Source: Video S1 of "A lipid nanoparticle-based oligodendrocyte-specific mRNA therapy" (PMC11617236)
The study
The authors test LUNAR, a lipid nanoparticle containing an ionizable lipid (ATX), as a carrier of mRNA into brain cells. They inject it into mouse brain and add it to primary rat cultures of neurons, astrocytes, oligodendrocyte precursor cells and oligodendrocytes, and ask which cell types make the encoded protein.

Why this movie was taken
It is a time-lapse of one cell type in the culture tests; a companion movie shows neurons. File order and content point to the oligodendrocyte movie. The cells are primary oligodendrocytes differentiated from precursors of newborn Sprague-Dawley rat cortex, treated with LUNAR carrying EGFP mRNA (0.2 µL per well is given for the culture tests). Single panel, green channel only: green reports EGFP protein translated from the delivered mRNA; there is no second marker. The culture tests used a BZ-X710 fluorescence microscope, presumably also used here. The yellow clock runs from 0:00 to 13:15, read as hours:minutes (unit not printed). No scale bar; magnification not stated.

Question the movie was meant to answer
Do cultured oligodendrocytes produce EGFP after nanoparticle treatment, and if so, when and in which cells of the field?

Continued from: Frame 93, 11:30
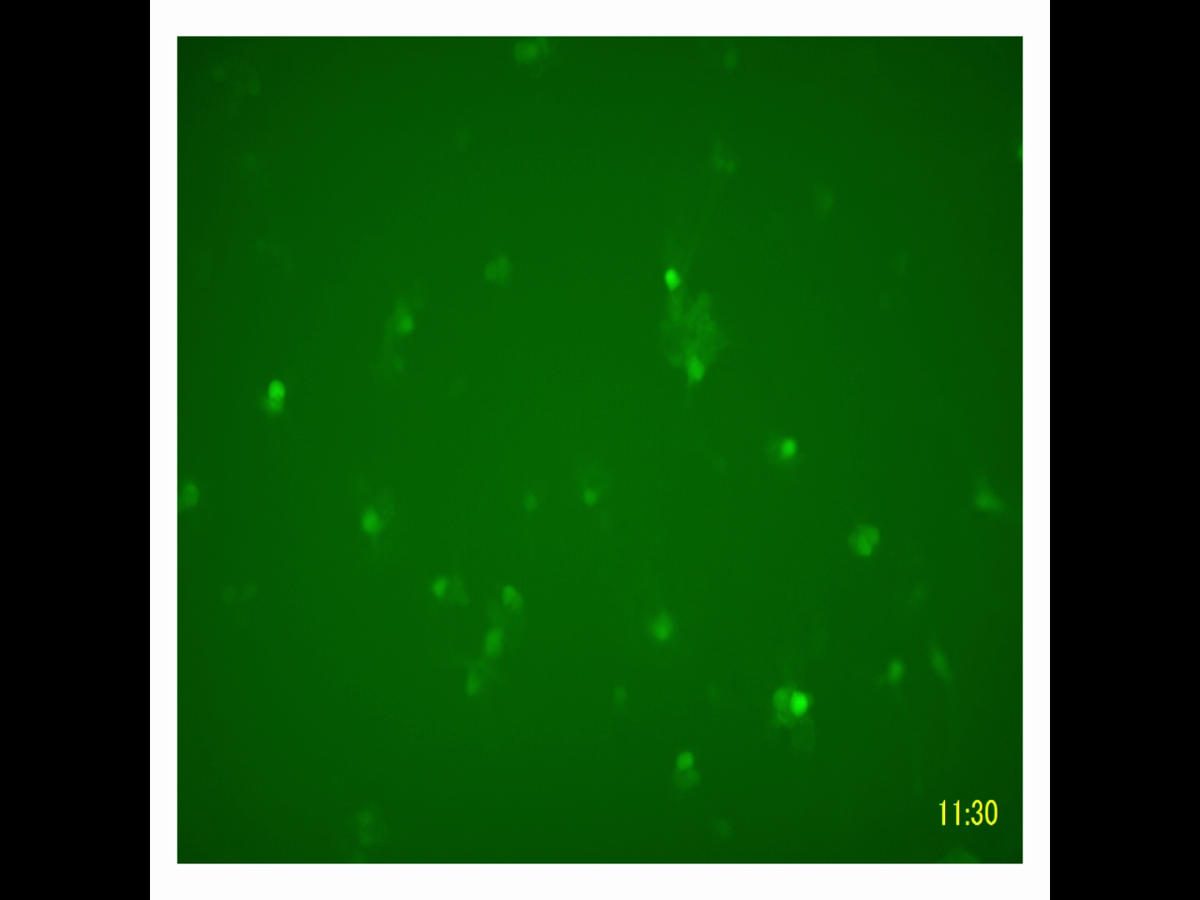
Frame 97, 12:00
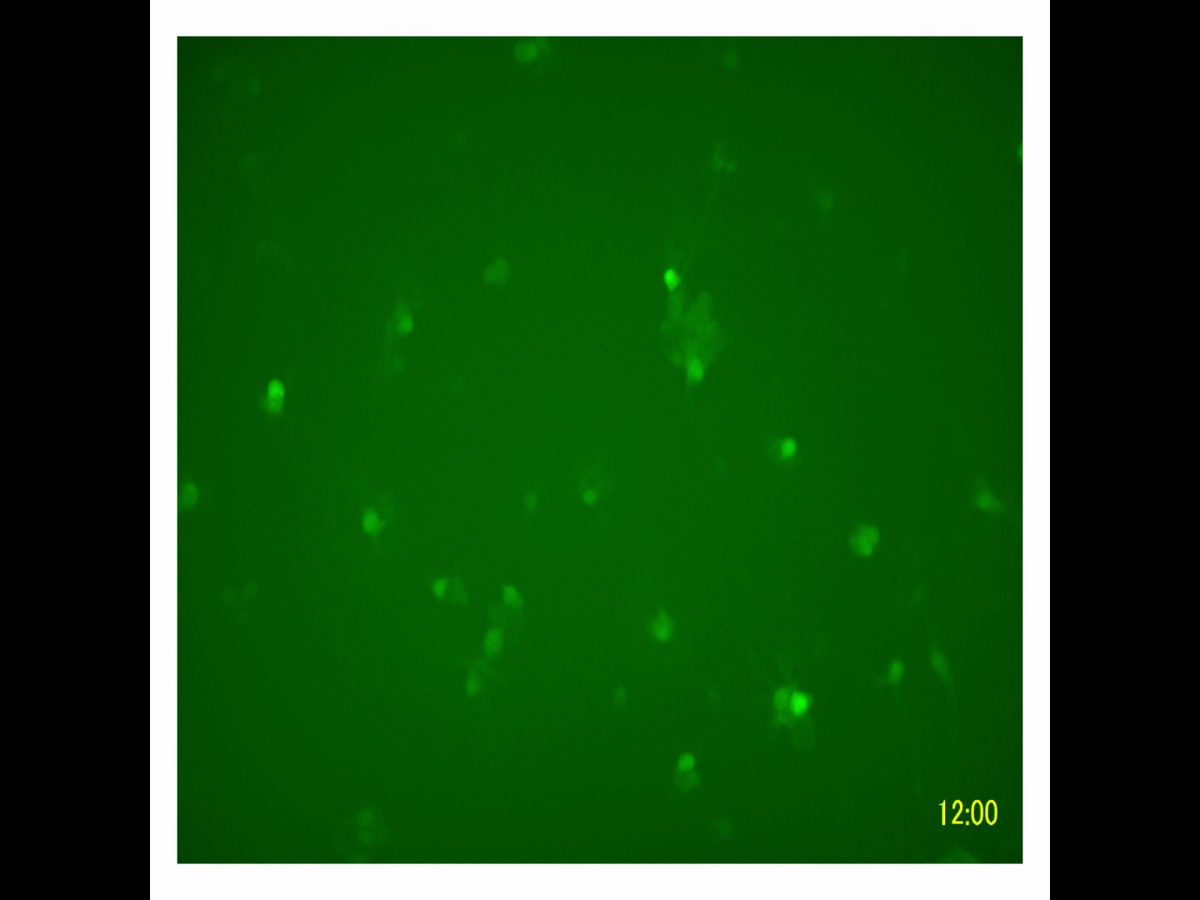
The oligodendrocytes continue to add EGFP, by about five per cent over this half hour, and more of their thin processes can now be traced. No new group of expressing cells appears. By 12:00 the early body above the cluster shows two diverging strands toward the upper field. Long, fine strands trail downward from the small body near the lower right and its spindle-shaped neighbour, and several short ones fan upward from the bright pair. They gain contrast along their length in place, with no advancing tip, so existing processes are being revealed rather than grown. Growing EGFP content should make them stand out, and slightly sharper focus probably helps.

The fan around the pair is the best hint so far of cells with several processes, although overlapping neighbours could contribute. The long, sparse strands do not resemble a mature branched arbor or membrane sheet. They could belong to immature oligodendrocytes, residual precursors or other glia, so shape still leaves identity open.

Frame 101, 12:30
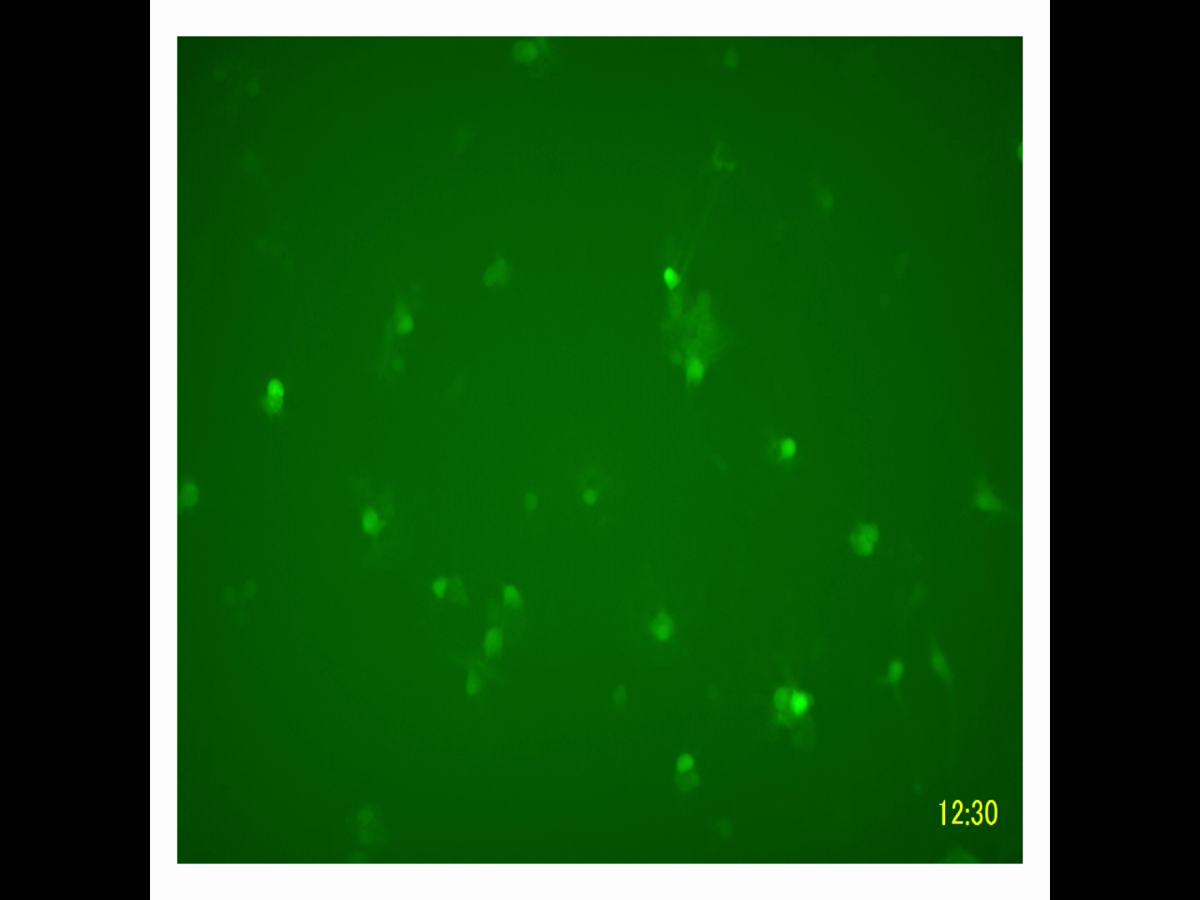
The oligodendrocytes keep accumulating EGFP over this half hour: their summed signal above local background rises by roughly a tenth against a similar background, in line with the preceding hours. No new group of expressing cells appears. Continued synthesis and maturation therefore still exceed loss.

Soluble EGFP now outlines more cell corners and process bases. The spindle-shaped cell near the lower right shows tapers at both ends, the body near the right edge looks more triangular, and one lower-left body shows short extensions on several sides. At the same time, the left of the two strands above the early body and part of the fan around the bright pair weaken slightly. Such mixed gains and losses fit a small focus change better than coordinated outgrowth and retraction. The long strand below the small lower-right body still ends near the same faint swelling, so it shows no measurable extension. These shapes support process-bearing glia, but still show no mature arbor or membrane sheet.

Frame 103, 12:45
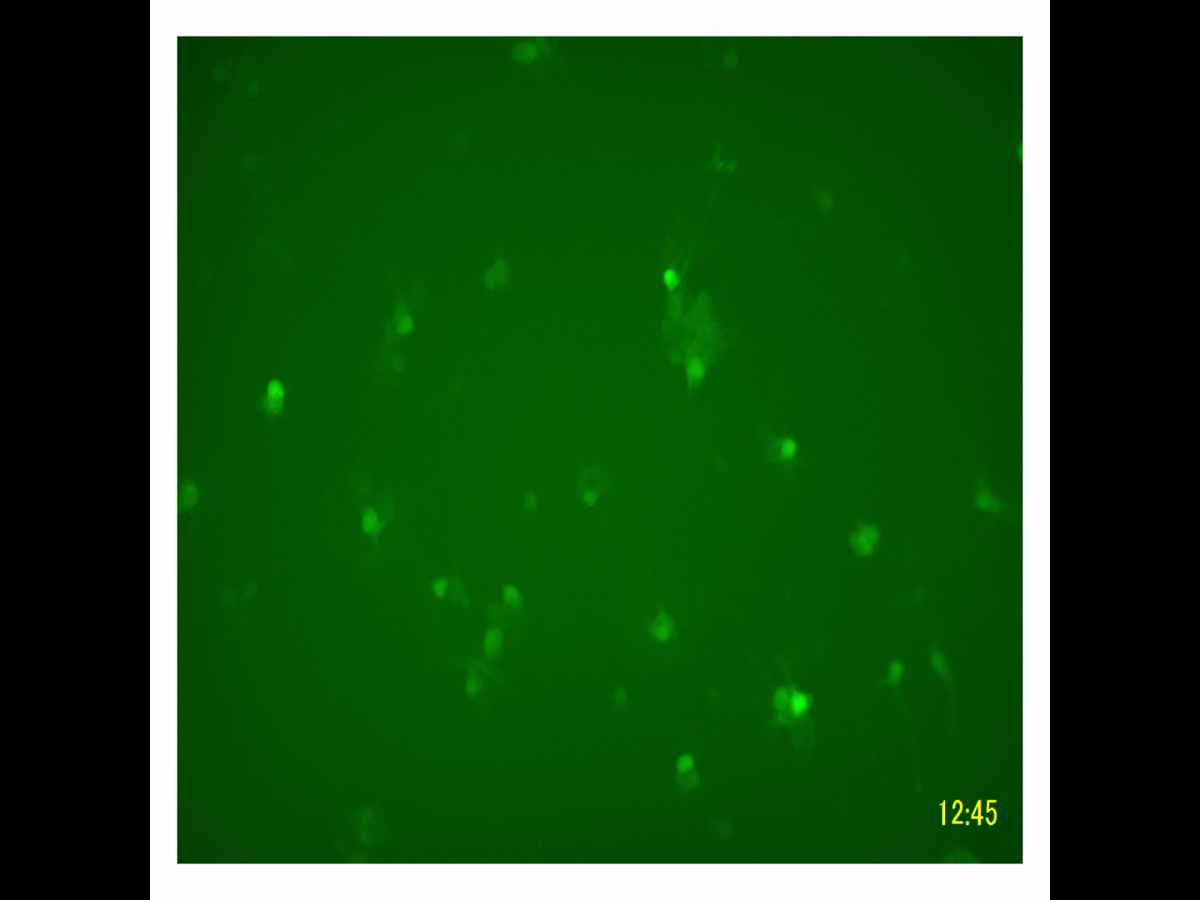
The oligodendrocytes hold their EGFP over these fifteen minutes: the same cells stay lit, no new expressing cell appears, and signal above local background is unchanged although the field dims by several per cent. So short a step is within the measurement's fluctuation and does not show that synthesis has come to match loss.

What changes is which thin processes can be seen. The left strand above the early body, which had weakened at 12:30, is traceable again along its former path, and the fan above the bright pair low on the right sharpens with it. Recovery in the same place supports persistent processes moving in and out of focus, rather than retraction followed by regrowth. A lower-left body also shows a finer stalk beneath it, while some very faint patches in the upper field soften, again as a small focus shift would produce. The long strand below the small lower-right body still ends near the same swelling, so outgrowth remains undetected.

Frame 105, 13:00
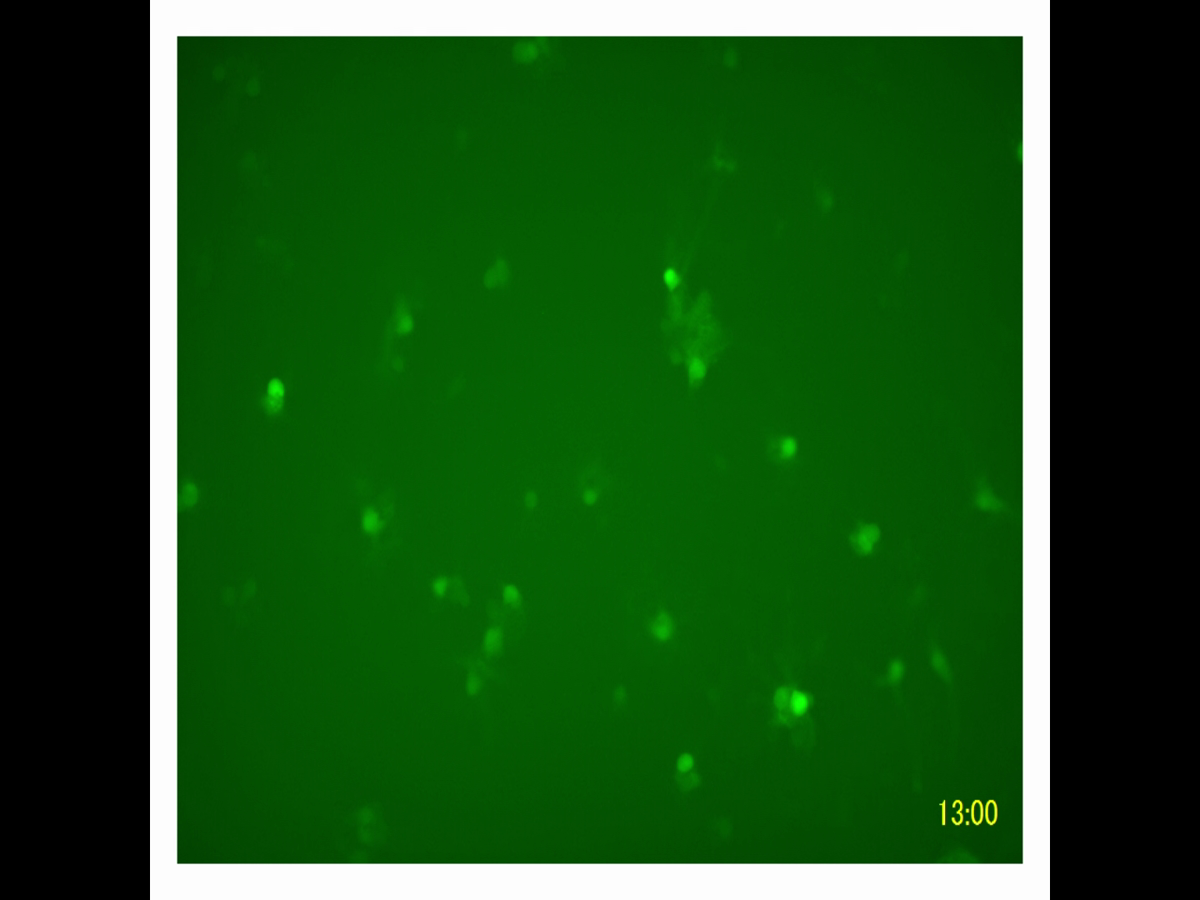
The oligodendrocytes still add EGFP: the same bodies gain about four per cent over local background in these fifteen minutes, as the general glow returns to its earlier level. One such step is close to the measurement's fluctuation and part may be illumination, but it continues the preceding rise. No new expressing cell appears.

The thin processes lose definition while thicker cell bodies gain it. The left strand above the early body spreads into a blur, and the strand beside it and the fan above the bright pair low on the right soften. The body right of centre separates more clearly into lobes, and the bright pair keeps a distinct boundary. In culture, processes usually lie flat on the substrate while rounded somata stand above it, so a small rise in focal plane would probably produce this opposite change. Coordinated retraction would not explain the sharper bodies. The lobes could be adjoining cells or one irregular soma; nothing shows a division.

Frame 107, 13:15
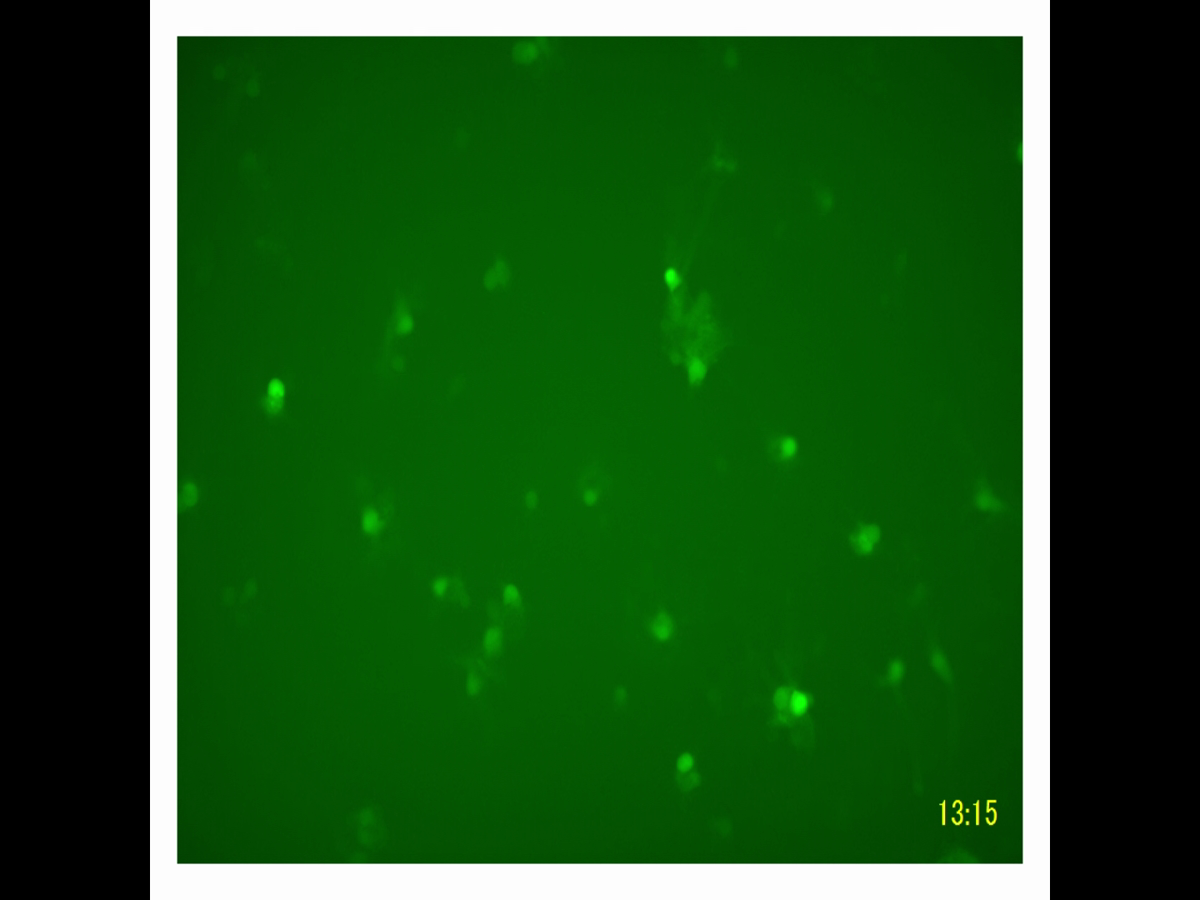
The oligodendrocytes end the movie still accumulating EGFP: the same bodies gain about four per cent more over these last fifteen minutes, against an unchanged background, and no new expressing cell appears. The processes above the bright pair low on the right and the strands above the early body stay about as soft as at 13:00. The long strand below the small lower-right body still ends near the same swelling, so no outgrowth is detected.

Across the movie, cells in this culture made EGFP from the delivered mRNA: the first probable expressers showed at 2:30 to 2:45, and expression was unmistakable by 4:45. From about 6:00 the summed signal rose almost in a straight line, about 2.4-fold from 8:00 to 13:15, with no plateau. A straight rise is expected if cytosolic mRNA and EGFP are both lost slowly, or if further mRNA escape replaces what decays; this channel cannot separate them. The lasting inequality between cells probably reflects how much mRNA each released into its cytosol. Silent cells remain invisible, so the expressing fraction is unknown, and shape alone does not confirm oligodendrocyte identity.

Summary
LUNAR particles carry EGFP mRNA into cells. By the known route for other lipid nanoparticles, cells endocytose them, a small fraction of the mRNA escapes damaged endosomes (PMC12217163), and cytosolic ribosomes translate it without nuclear entry. EGFP then folds and matures, so fluorescence reports the whole chain, not uptake. The cultured cells, presumably oligodendrocytes, stayed at baseline to about 2:15. Two candidate cells gained signal by 2:30 to 2:45, about sixteen sites had risen by 3:45, and about two dozen were distinct by 4:45; dimmer cells followed until about 9:00. The established cells then kept accumulating EGFP almost in a straight line to the end, about 2.4-fold from 8:00 to 13:15, with no plateau. On display values this means synthesis still exceeded loss, as expected if mRNA and EGFP are lost slowly or escape continues. In lipoplex-transfected cells, GFP began about 3.1 hours after dosing on average, and modelled half-lives of mRNA and GFP are about 11 and 12 hours (PMC4169511). EGFP also revealed thin processes, faintly from 6:15 and clearly by 8:45; brief fading and return along the same paths fit focus shifts better than outgrowth or retraction.

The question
Yes, cells in this culture produce EGFP after treatment. It is suggestive at 2:45, stronger at 3:45 to 4:00, convincing by 4:45, and widespread at 8:00, 11:30 and 13:15, against the nearly blank 0:00 frame. Expressing cells, more than forty sites in all, are scattered and unequal; the strongest include the brighter of the pair low on the right, the one at far left and the body above the central cluster. The movie answers the question partly. It shows expression and timing clearly, but the dosing-to-zero interval is unstated, silent cells are invisible, and no marker or mature arbor confirms that expressing cells are oligodendrocytes. There is no untreated control. A companion movie, presumably the neurons, has far fewer and weaker bright cells, and the brightest levels off; its display settings may differ, so this is only a rough comparison.

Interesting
First, neighbours differ severalfold, and onset time does not fix the outcome: the bright body low on the right leads throughout, but the far-left cell overtakes the early body above the cluster at about 10:00. Cells may differ in endosomal escape or translation rate. The inequality is clear, the cause a guess; labelled mRNA, an endosomal-damage reporter and single-cell intensity traces could test it.

Second, the central cluster is faintly visible at 0:00, stays level while its lower body begins to express, then becomes a broad, patchy area by 8:00. It could be flattened cytoplasm, perhaps an early membrane sheet, or overlapping weak cells with autofluorescence. Confidence is low; MBP and nuclear staining plus untreated controls would help.

Third, some cells move while most stay put. Two bodies near the bottom, more than two body widths apart at 4:30, draw into contact by about 9:00, and a dim body in the upper field shifts by most of its width and elongates between 8:00 and 13:15. Some cells also have long, sparse strands. They may be immature or residual precursors. The movement is clear, identity uncertain; phase-contrast tracking followed by PDGFRα, MBP and GFAP staining could resolve it.

